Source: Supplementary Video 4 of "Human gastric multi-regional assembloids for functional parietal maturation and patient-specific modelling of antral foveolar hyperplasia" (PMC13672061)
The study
The authors grow organoids from stomach biopsies of children, taken separately from fundus, body and antrum, and let them self-assemble in floating collagen I gel, in that order, into one tube-like assembloid (MRA). They test how far it resembles stomach epithelium, including acid secretion.

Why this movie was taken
It is the control of a live acid assay, without histamine (acid stimulator) or omeprazole (proton pump inhibitor). Live MRAs were cut lengthwise in half and stained with acridine orange (10 µM), shown in green (500–550 nm) and red (600–650 nm). The dye's emission shifts towards red at pH 3.5 or below. Three labelled panels, separated by red lines, show fundus, body and antrum. Images were taken every 10 min; no clock is printed, total duration is not stated for this file, and its roughly 33 distinct frames may include video transitions. A scale bar is drawn, but its length is not given for this movie.

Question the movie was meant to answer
Without added drugs, what do the green and red signals look like in each region, and do they change over time?

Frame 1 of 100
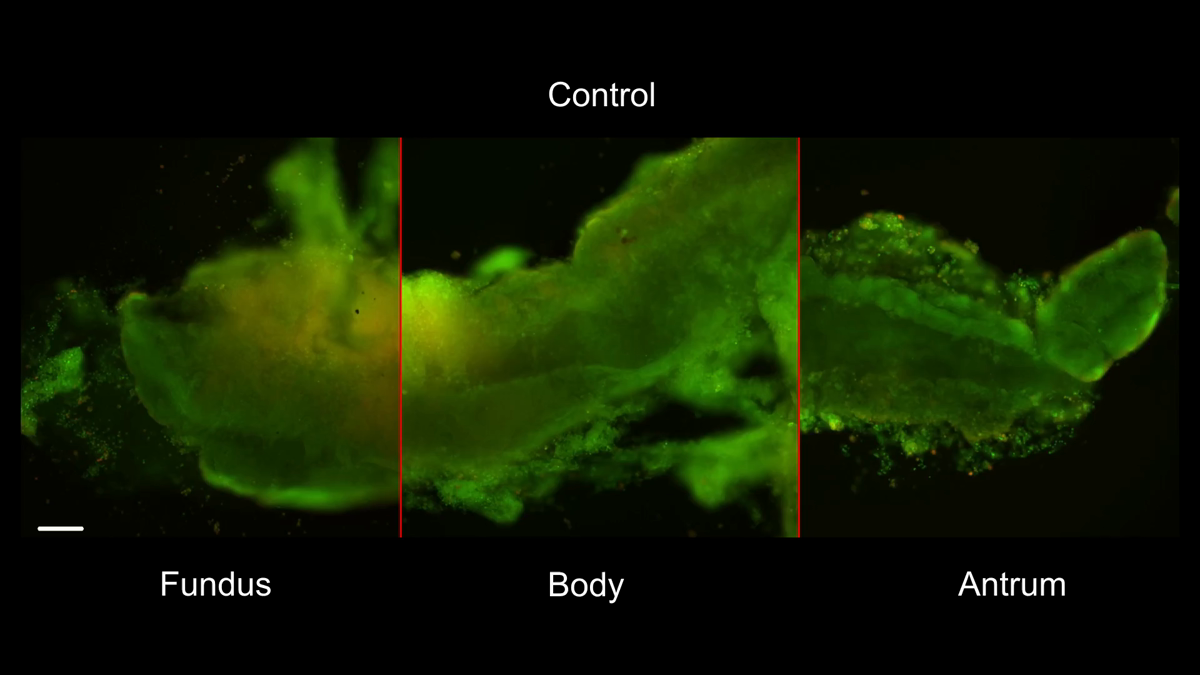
The assembloid is a tube of human gastric epithelium, grown from children's fundus, body and antrum organoids that fused in collagen, and here it has been slit lengthwise. In the stomach, parietal cells of the fundus and body pump protons through the H⁺/K⁺-ATPase; histamine raises their cAMP and drives pumps to the apical membrane. The antrum is mainly mucous and endocrine, with few parietal cells. Acridine orange enters living cells, becomes trapped where it is protonated, and shifts to longer-wavelength emission as it concentrates. This control asks how much acid signal the tissue shows, and whether it drifts, with neither histamine nor omeprazole.

At the start, most of the epithelium emits in the short-wavelength channel, as expected for dye in near-neutral cells. The fundus already has a diffuse acid-shifted glow in its interior, continuing into the adjoining end of the body, which suggests some basal acidity. However, both channels are bright at that body end, so thick, out-of-focus tissue or heavy dye loading could contribute. The rest of the body and the antral wall show little shift. Scattered acid-shifted specks among loose cell clumps along the antral margin are more likely lysosomes or dying cells, where dye also binds RNA, than secretion.

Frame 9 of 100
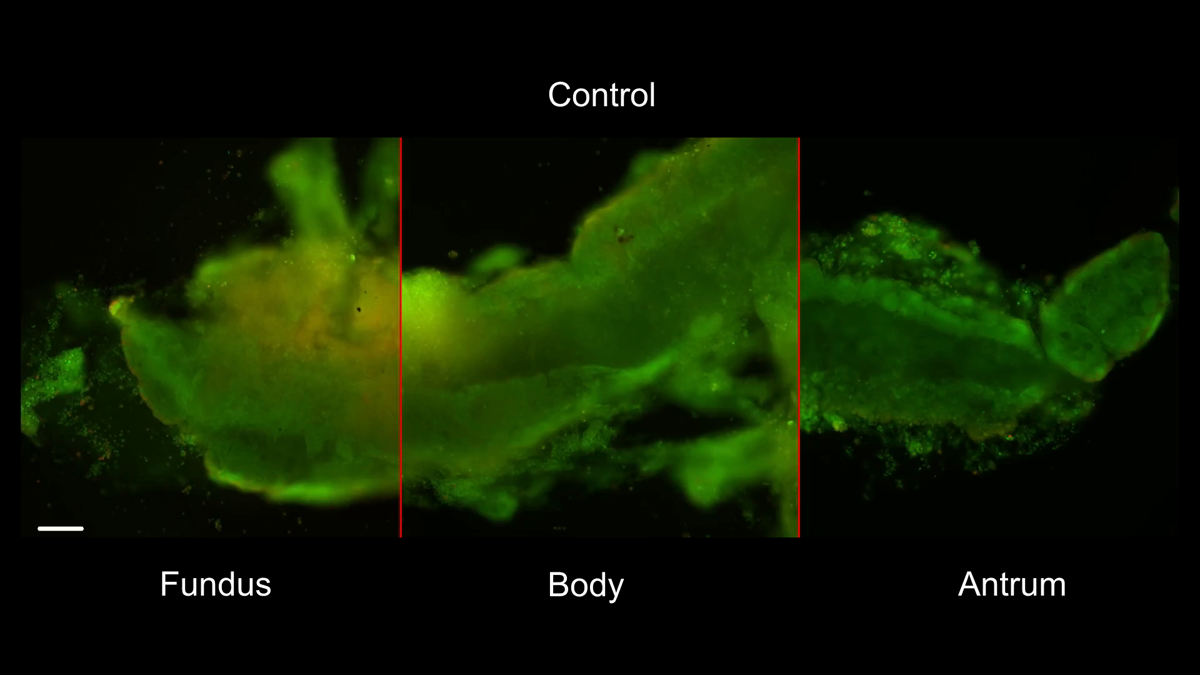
Without histamine, the fundic and body epithelium shows no general gain in acid-shifted signal, but the outer cut margin of the fundus begins to change. There the balance tips toward long-wavelength emission while tissue just inside it does not. Marginal cells may be concentrating dye in acidic vesicles or suffering from the cut; local acid secretion cannot be excluded. The fundic interior keeps the same balance, which fits a steady basal signal or thick tissue.

The body loses about 15% of its long-wavelength signal almost everywhere, and the patch at its fundic end dims in both channels. One such fall neither proves nor excludes secretion.

The antrum loses over 40% of its long-wavelength signal and most specks among its loose cells fade. The haze in the empty space around it falls too, so free dye or a display or exposure difference explains at least part of this, and it cannot be read as acidic vesicles running down.

The fundic wall's free tip curls outward, the adjacent notch opens, and the tip brightens in both channels. This is probably passive relaxation of the slit tissue, with the brightening due to folding or focus.

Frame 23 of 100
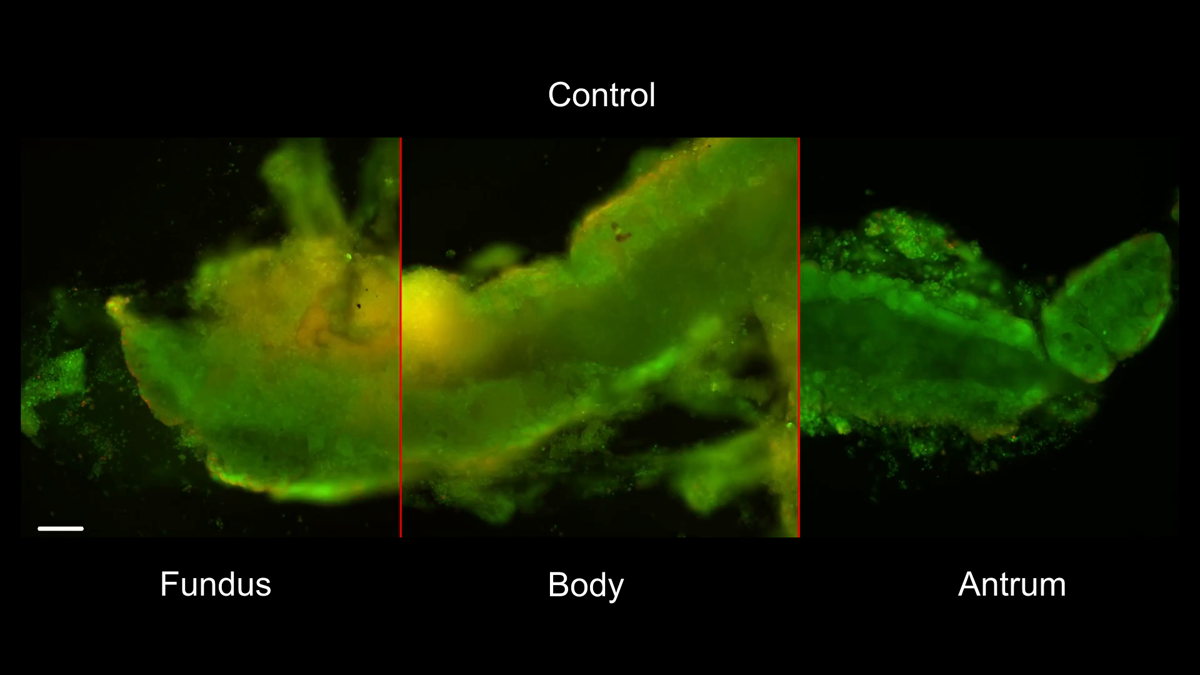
The body epithelium abruptly gains acid-shifted acridine orange signal without any added stimulant, in a single new image. Its long-wavelength signal rises about 1.7-fold and its short-wavelength signal about 1.2-fold. The patch at its fundic end brightens in both channels, mainly in the long-wavelength one.

Basal parietal cell secretion, perhaps prompted by the tissue's own histamine, could trap more dye. But secretion should favour gland-bearing epithelium, whereas here patch, walls and loose peripheral strands rise by nearly the same factor and the empty background brightens as well. A change in exposure, illumination or display is therefore more likely. The fundus rises too, by about a quarter, so the two regions do not share one factor.

The fundic outer margin stands apart: its long-wavelength share rises again while the tissue just inside keeps its balance, and its edge breaks into bright beads along the cut. A panel-wide gain would not do this alone, so cells at that margin are probably accumulating acidic vesicles or becoming damaged, with focus as the main alternative.

The antrum brightens by about a quarter in the short-wavelength channel, with its long-wavelength signal rising nearly in parallel, so it shows no acid response.

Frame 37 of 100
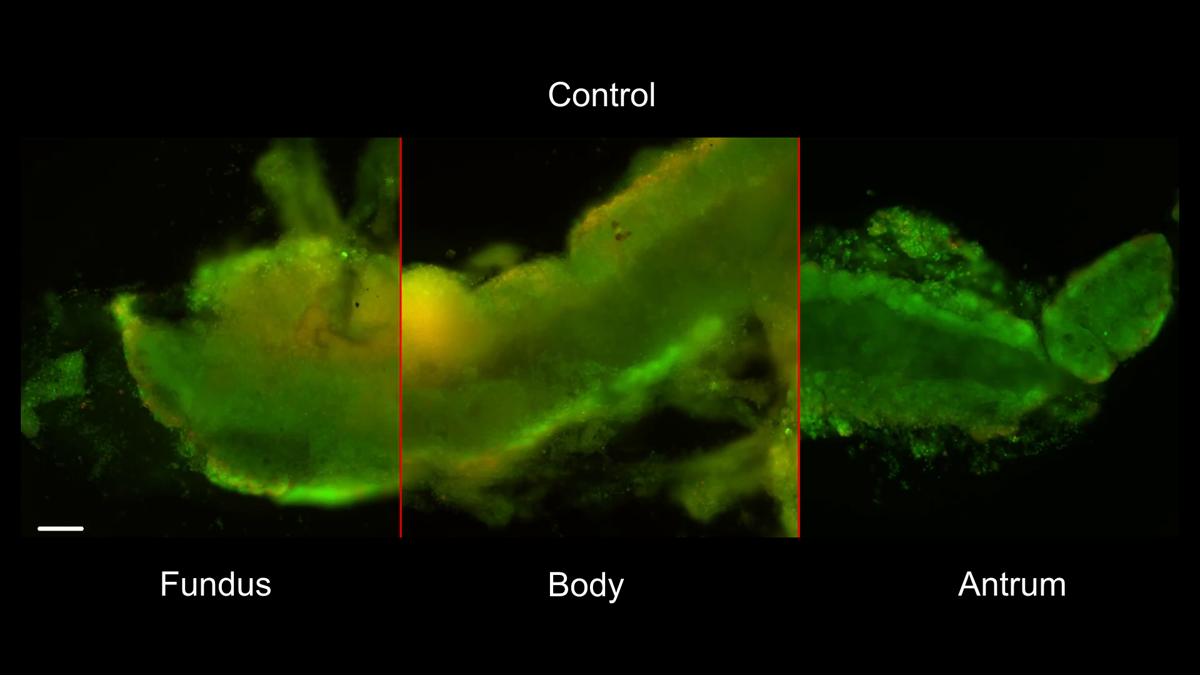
The unstimulated epithelium holds much of its acid-shifted signal but does not build on it. The interval adds one new image per region. The fundus loses most of its recent long-wavelength gain, falling by about 16%, and its interior returns to its earlier balance. The body keeps its gain, while its short-wavelength signal falls by about 10%, so the patch at its fundic end moves further toward long-wavelength emission mainly by losing the other channel. Parietal cells steadily raising output in both regions would not produce this split.

The fundic outer margin resists the fall: its bright beads spread into a broader, rougher band and keep their acid-shifted balance as the interior loses its own. This supports a local change in marginal cells, such as enlarged lysosomes or damage, rather than a panel-wide gain.

The lower cut walls of fundus and body are brighter in short-wavelength emission, and the body's bright segments join into a continuous ridge. These cells are probably near neutral and folding into a thicker layer or taking up dye, though refocusing could contribute, since nearby strands dim. The antrum barely changes.

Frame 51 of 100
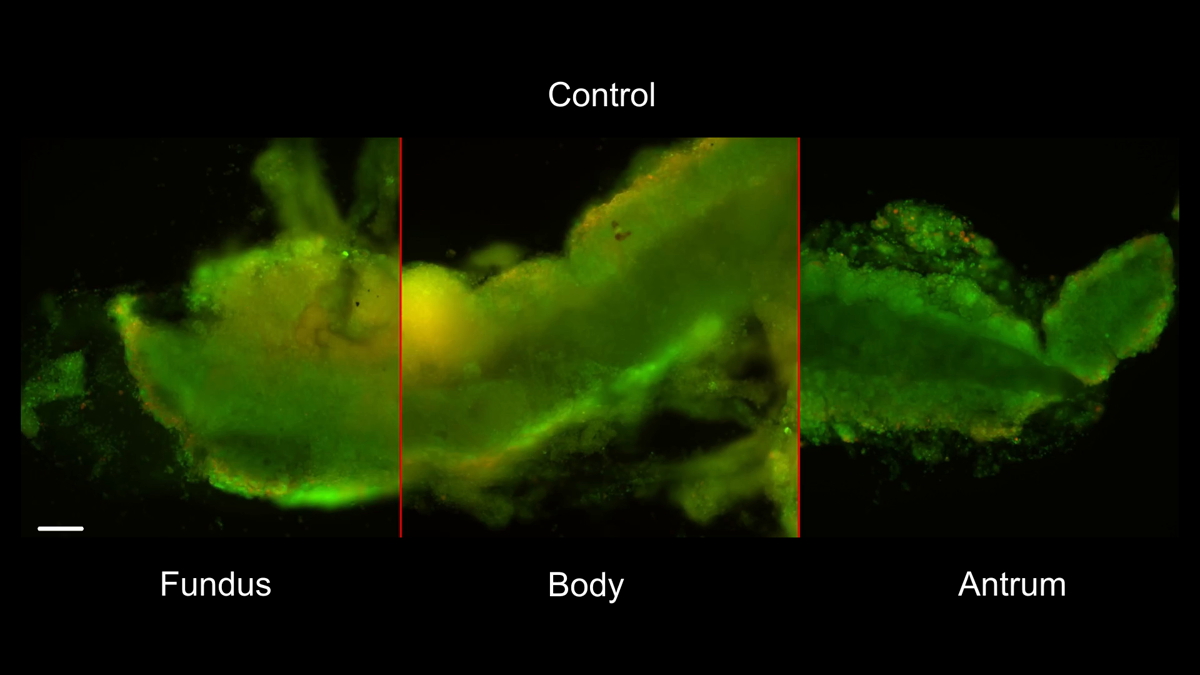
The antrum now carries the main change, and it looks more like stressed or shed cells than acid secretion. In one new image, acid-shifted acridine orange becomes distinct in rounded, cell-sized spots within the loose clump beside the upper wall, from about two to eleven, and strengthens along the lower wall's fringe and the neighbouring tissue piece. The antral interior gains almost nothing beyond a small rise in background haze, as expected where parietal cells are scarce. The spots probably mark dying cells with swollen acidic lysosomes or dye bound to exposed RNA.

A few marks lay at similar places in the clump before, while cell outlines at the margins now sharpen and the wall's bright inner ridge softens. A shift in focal plane could therefore have revealed some spots already present. The upper wall's outer layer also looks broader and more granular, which could be focus or cells rounding up.

The fundus and body change little. The patch at the body's fundic end moves slightly back toward short-wavelength emission, and the fundic margin keeps its acid-shifted beads, so neither supports progressive tissue-wide basal acidification.

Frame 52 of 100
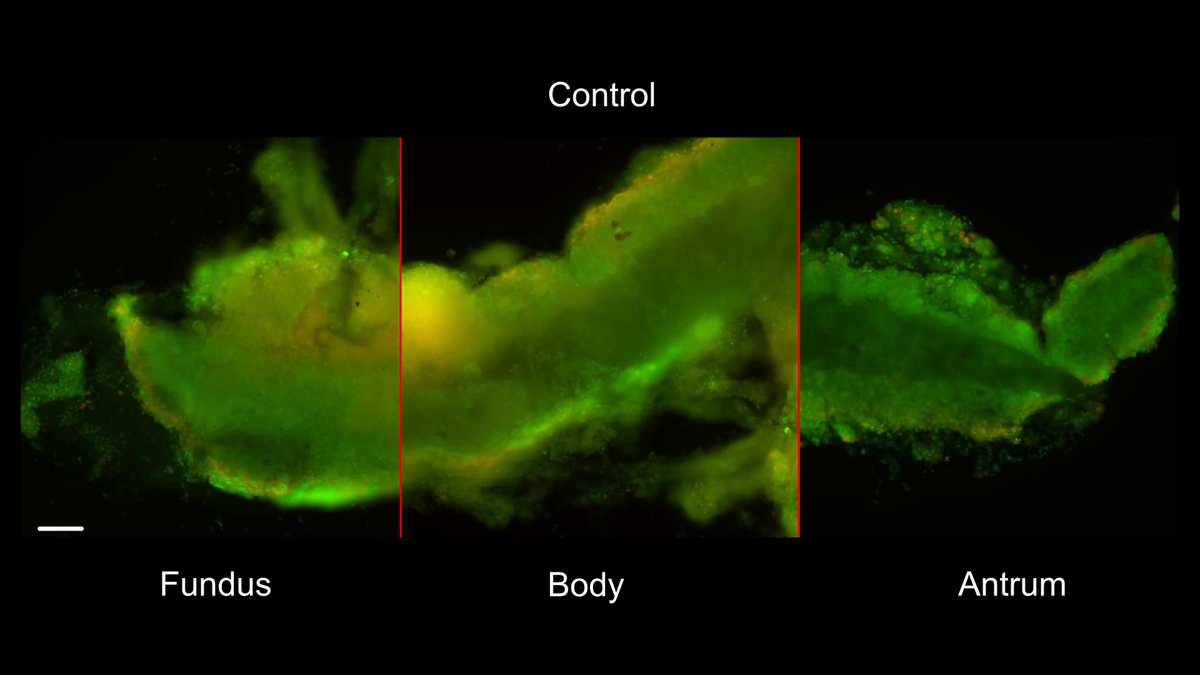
The epithelium tells us nothing new here, because all three regions still show the images already described. No fresh time point separates these two frames, so the unchanged body patch, fundic margin and antral spots say nothing either way about parietal cell secretion or cell death.

This also sets how the steps should be read. The tissue is sampled only every 10 minutes and each image is held for about 12 to 14 frames, so a response developing over several minutes would look abrupt. Suddenness alone is therefore no evidence of an imaging artefact; what matters is whether a change follows the tissue's anatomy or scales a whole panel. The antral images are held for a shorter time than the fundic and body ones, so the same frame need not show the same moment in each region.

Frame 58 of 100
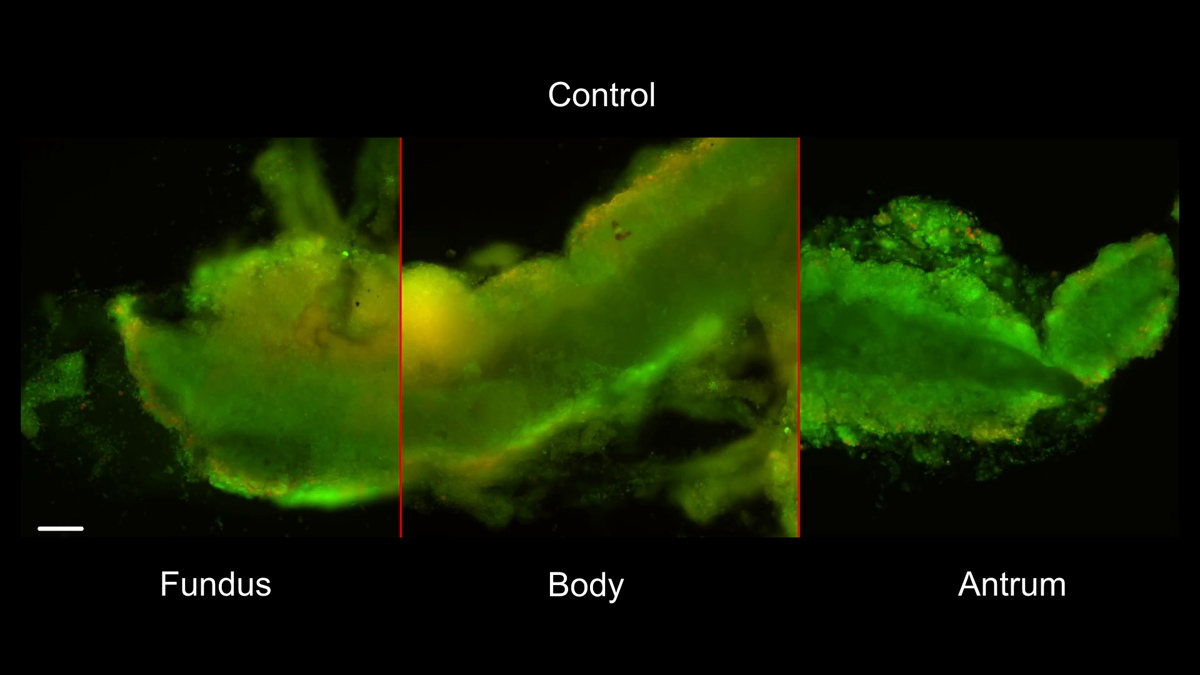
The antral epithelium brightens in both acridine orange channels, by about a third each, so its balance hardly moves and there is no sign of acid secretion. The rise comes in one new image and spans both walls, the interior, the loose cell clump and the neighbouring tissue piece. Near-neutral cells could be taking up more dye, but intact wall and loose cells are unlikely to load together in proportion. Dye leaking from acidic vesicles should raise one channel while lowering the other, and that is not seen. A change in illumination, exposure or display in this panel is more likely.

The acid-shifted spots in the clump keep their positions and roughly their number, which fits a fixed set of stressed or dying cells rather than continuing death. The neighbouring piece's edge becomes more lobed, so its surface cells may be rounding up or loosening, although the brighter image also makes its rim easier to see.

The fundus and body show no new image in this interval, so their stillness is no evidence about parietal cells there.

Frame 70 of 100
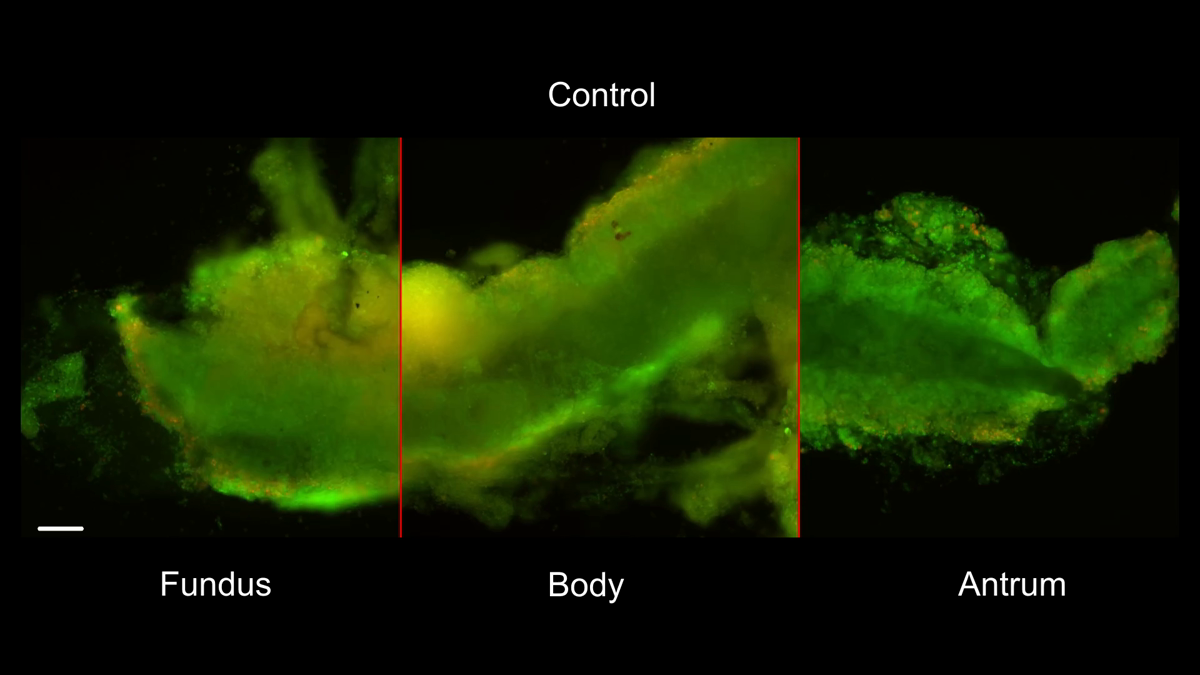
The fundus gains acid-shifted acridine orange signal along its outer cut margin, while its interior keeps the same balance. The margin forms a broad, frayed band of bright specks, and its edge cells again shift toward long-wavelength emission. Because the tissue just inside stays flat, this is a local change: probably cells at the cut edge with enlarged acidic vesicles, or dying and exposing RNA. Acid-secreting cells exposed at the edge remain possible.

At the body's fundic end, the patch dims slightly and shifts toward short-wavelength emission, as does the rest of the body, so parietal cells there show no growing output.

The antrum loses part of its short-wavelength gain while its long-wavelength signal holds. The acid-shifted spots stay in the same cells, and the fringes stand out more mainly because their surroundings darken. This partial reversal favours an illumination, exposure or focus difference over lasting dye uptake. The neighbouring piece spreads by about 4 to 5%, with its upper edge bulging outward, even as it dims. Loosely attached tissue is probably relaxing or settling.

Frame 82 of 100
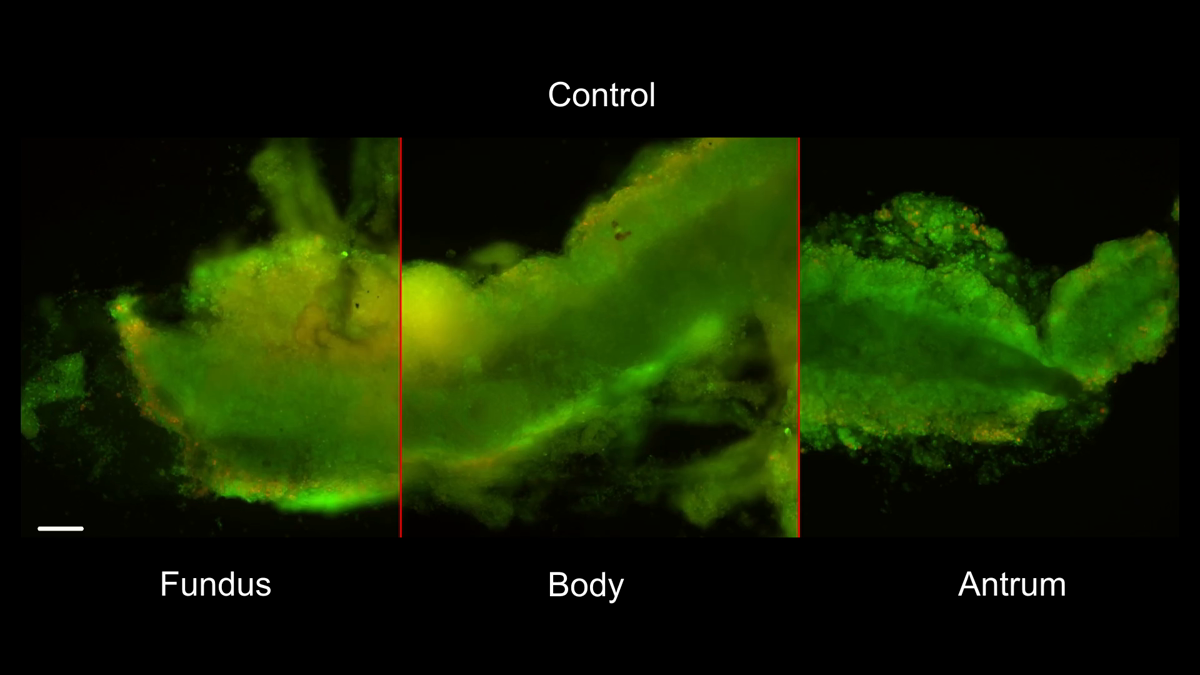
The body loses acid-shifted acridine orange signal, the opposite of what parietal cells turning on their proton pumps would produce. The fall is about 9% and reaches the patch, interior, ridge and far end alike, while the short-wavelength signal holds. So even a loss is spread over the whole panel: the dye's concentrated form may be leaving acidic compartments or bleaching, or the exposure or display may have changed. In other cells, light itself drives acridine orange out of lysosomes (PMC10459729), but the matching short-wavelength rise expected there is not clear here.

The fundus does not follow. Its interior brightens slightly in both channels at constant balance, and its outer margin shifts a little further toward long-wavelength emission as the speckled band widens and frays. Opposite trends in the two acid-secreting regions argue against a shared rundown of basal acidity. They fit better with slow damage or lysosomal loading at the fundic cut edge, apart from whatever dims the body.

The antrum shows no new image, so its unchanged spots say nothing about whether cells there are still dying.

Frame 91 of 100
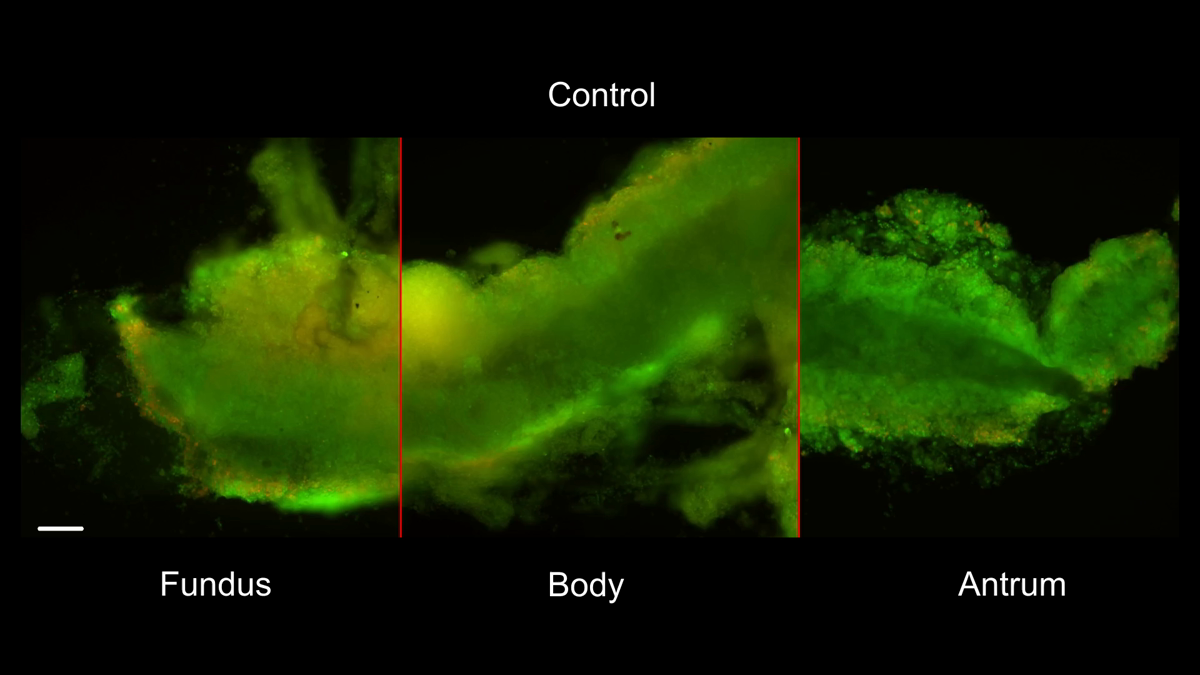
The antral epithelium brightens slightly in the short-wavelength channel, by about 6%, with no gain in acid-shifted signal, so it gives no sign of acid secretion. Wall, interior, loose clump and neighbouring piece share the rise. A change common to intact and loose tissue fits a small focus, exposure or display difference better than a cell response. The acid-shifted spots remain in the same clump cells and along the lower margin, so no new cell death is evident.

The fundus and body show no new image here. Their mixed interior signal and the fundus's speckled outer margin are those already described, and they neither support nor weaken a further rundown in the body. Parietal cells could still be secreting at a low, steady rate, but this movie alone cannot assign the signal to their proton pumps.

